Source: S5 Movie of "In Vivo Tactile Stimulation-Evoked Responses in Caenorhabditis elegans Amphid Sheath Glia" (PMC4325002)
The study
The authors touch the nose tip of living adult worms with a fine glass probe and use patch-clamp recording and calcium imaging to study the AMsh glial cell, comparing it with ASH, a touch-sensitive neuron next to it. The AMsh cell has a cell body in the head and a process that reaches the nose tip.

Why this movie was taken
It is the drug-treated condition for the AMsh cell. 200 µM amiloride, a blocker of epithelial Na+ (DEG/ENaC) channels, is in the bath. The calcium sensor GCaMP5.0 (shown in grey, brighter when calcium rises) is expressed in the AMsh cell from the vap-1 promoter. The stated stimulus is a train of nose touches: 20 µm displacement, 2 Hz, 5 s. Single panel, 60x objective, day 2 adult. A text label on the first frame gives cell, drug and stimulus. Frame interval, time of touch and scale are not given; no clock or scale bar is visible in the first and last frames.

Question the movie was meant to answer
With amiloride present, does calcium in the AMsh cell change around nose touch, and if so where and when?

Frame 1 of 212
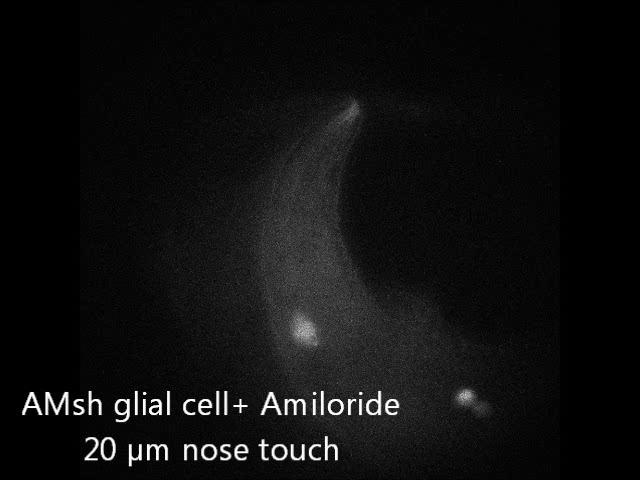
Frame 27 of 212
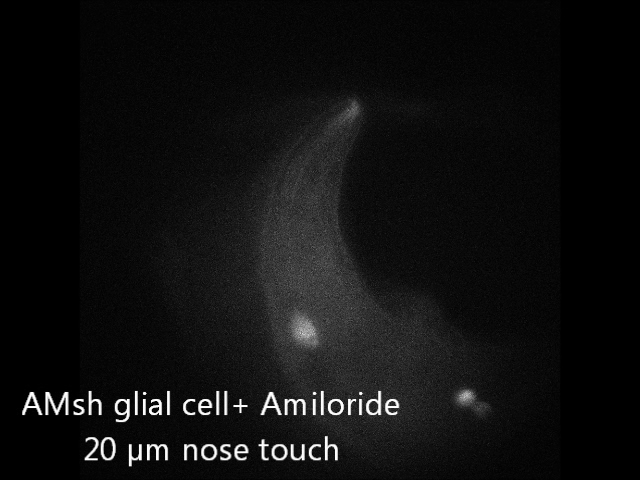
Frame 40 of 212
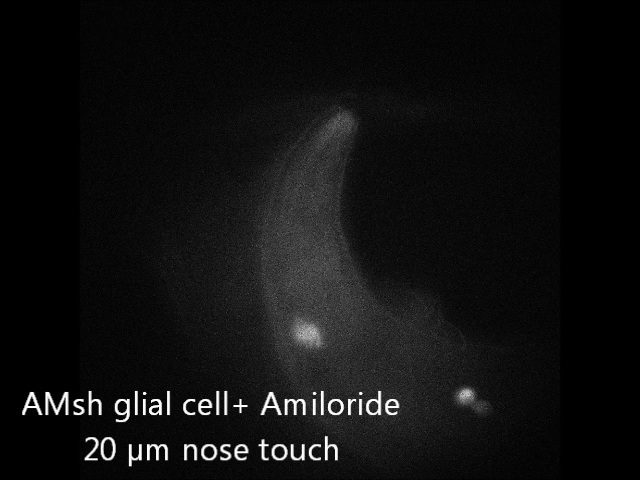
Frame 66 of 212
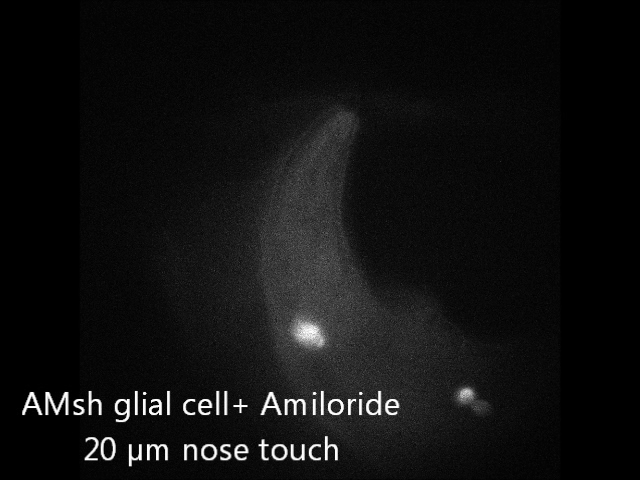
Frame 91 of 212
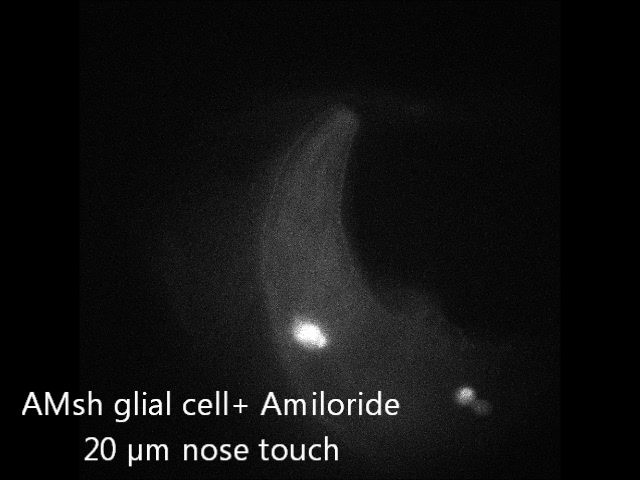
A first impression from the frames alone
Somatic calcium rises steeply after a long silent delay, with amiloride present. The frames show the nose displaced from about frame 36 to 40, a presumed soma that stays near baseline to about frame 53-57, then a clear rise by 61 and a display-limited plateau by about 79. A silent interval of about 20 frames followed by a steep rise is not a simple passive echo of the push. Inference: something must accumulate or travel before the soma responds, such as depolarization reaching a threshold for L-type channels, regenerative store release, or a signal from a neighbouring cell. Since amiloride is present, amiloride-sensitive DEG/ENaC channels are not strictly needed if touch caused the rise. One worm, an unmarked touch time and an unknown frame interval limit this, and a late spontaneous event is not excluded.

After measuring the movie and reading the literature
Glial cell body lights up after nose touch
In one worm bathed in amiloride, calcium in the glial cell body stays nearly flat for about five camera images after the nose is pushed and then rises steeply; the paper already reports this lag and, in untreated worms, calcium travelling from the nose tip to the cell body.

The AMsh cell is a glial cell with its body in the head and a long process ending at the nose tip. The first reader saw the nose pushed at about frame 36 and the presumed cell body brightening only after about frame 57, with amiloride present.

That is correct in the pixels, for one cell in one worm. The file shows 51 real images, each held for four or five frames, so the gap is about five images, or about 10 s if images are 2 s apart (inferred from Fig 4K). The nose shifts at frames 36-40 and at no later point. The cell body stays at 96-109% of its earlier brightness through frame 53, then reaches 123% at frame 57, 167% at frame 61 and 321% at frame 79. The small excess at frames 49-56 may be movement. Saturation from frame 66 hides the height of the plateau but not the onset. A bright object nearby changes by about a tenth, so lighting and display scaling are not the cause.

What cannot be tested here comes first: there is no probe record, no untouched control and no visible process between tip and cell body. Travel of the signal in this worm is therefore inferred. The tip region gives mixed evidence: part of it brightens at the push and then fades, but the very tip dims, and movement confounds both.

The explanation comes from elsewhere. In all three AMsh cells of the two untreated movies, brightness rises first at the nose end and last in the cell body. The source paper says that the signal travels this way, gives a cell-body delay of 13 ± 1 s (n = 10), and states that amiloride does not block it. Fig 4K plots the delayed rise with amiloride, though 2-3 images earlier than in this movie. In S4 the ASH neuron shows no sustained rise with amiloride.

So the reader was right that this is not an instant echo of the push and that amiloride-sensitive channels are not strictly needed. 'Silent' applies to the cell body only, since the process is active during the gap in the untreated worms. The mechanism is open: later work shows that EGL-19 is needed for a full response and PEZO-1 is not. A possible slowing of the front holds in both cells of S1 but is mixed in S2. The observation is sound but ordinary: it is the paper's own result.

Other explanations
1. Late spontaneous soma event unrelated to touch: ~4%. Needed test, mock touch, does not exist. Against: same lag in 3 of 3 cells of S1 and S2, Fig 3C-D, Fig 4J-K and n=10 in the text.
2. Movement, focus or display artefact: ~2%. Against: nose and soma are nearly still while the soma more than triples; the neighbouring object stays within 11%. It may explain the +5 to +9% at images 13-14.
3. Touch really began near frame 57: ~3%. Against: displacement only at frames 36-40 and no step near frame 57. A probe record is missing.
4. Local soma threshold (L-type channel or store) with no travelling signal in this worm: ~10%, as the sole source of the lag; it overlaps with the 90% above. Against: the intermediate process fills in order in S1/S2. EGL-19 is needed for full touch responses but no lag was given there; it cannot be tested in S5.
5. Signal from a neighbouring cell: ASH is unlikely, because S4 ASH shows no sustained rise around its movement at images 16-18 (single-image deviations of +6 and -9% there go with movement) and AMsh current latency is 4.3 ms. Other neighbours are untested.

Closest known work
PMC4325002 (opened, source) is the nearest: same lag, same tip-to-soma spread, same amiloride resistance. What is left as new: nothing for the observation; only my onset numbers for this one amiloride clip, and the tentative slowing of the front in S1.
PMC9247319 (opened, passages): same 20 µm, 2 Hz, 5 s touch; rises in AMsh soma and processes, significantly reduced in egl-19(n582) and by AMsh egl-19 RNAi, not in unc-2 or cca-1. Differs: the passages read give no soma lag and no amiloride.
PMC12231307 (opened, passages): AMsh touch responses persist without pezo-1; no amiloride or soma lag in the passages read.
Duan 2020 and Fernandez-Abascal 2022 (Neuron) were seen only as citations and not opened.

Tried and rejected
Repeated frames: real, so frame counts were converted to 51 images. Saturation: affects the plateau, not onset. Focus or lamp change: rejected with the neighbouring object. Second touch near frame 57: none found. Slowing front as a general AMsh feature: rejected, S2 is mixed. ASH as a timed control in S3: withdrawn, no clear touch movement found there. Kymograph in S5: not possible, the process cannot be separated from head haze; the distance-binned profile is mixed. Exact match to Fig 4K: not established.

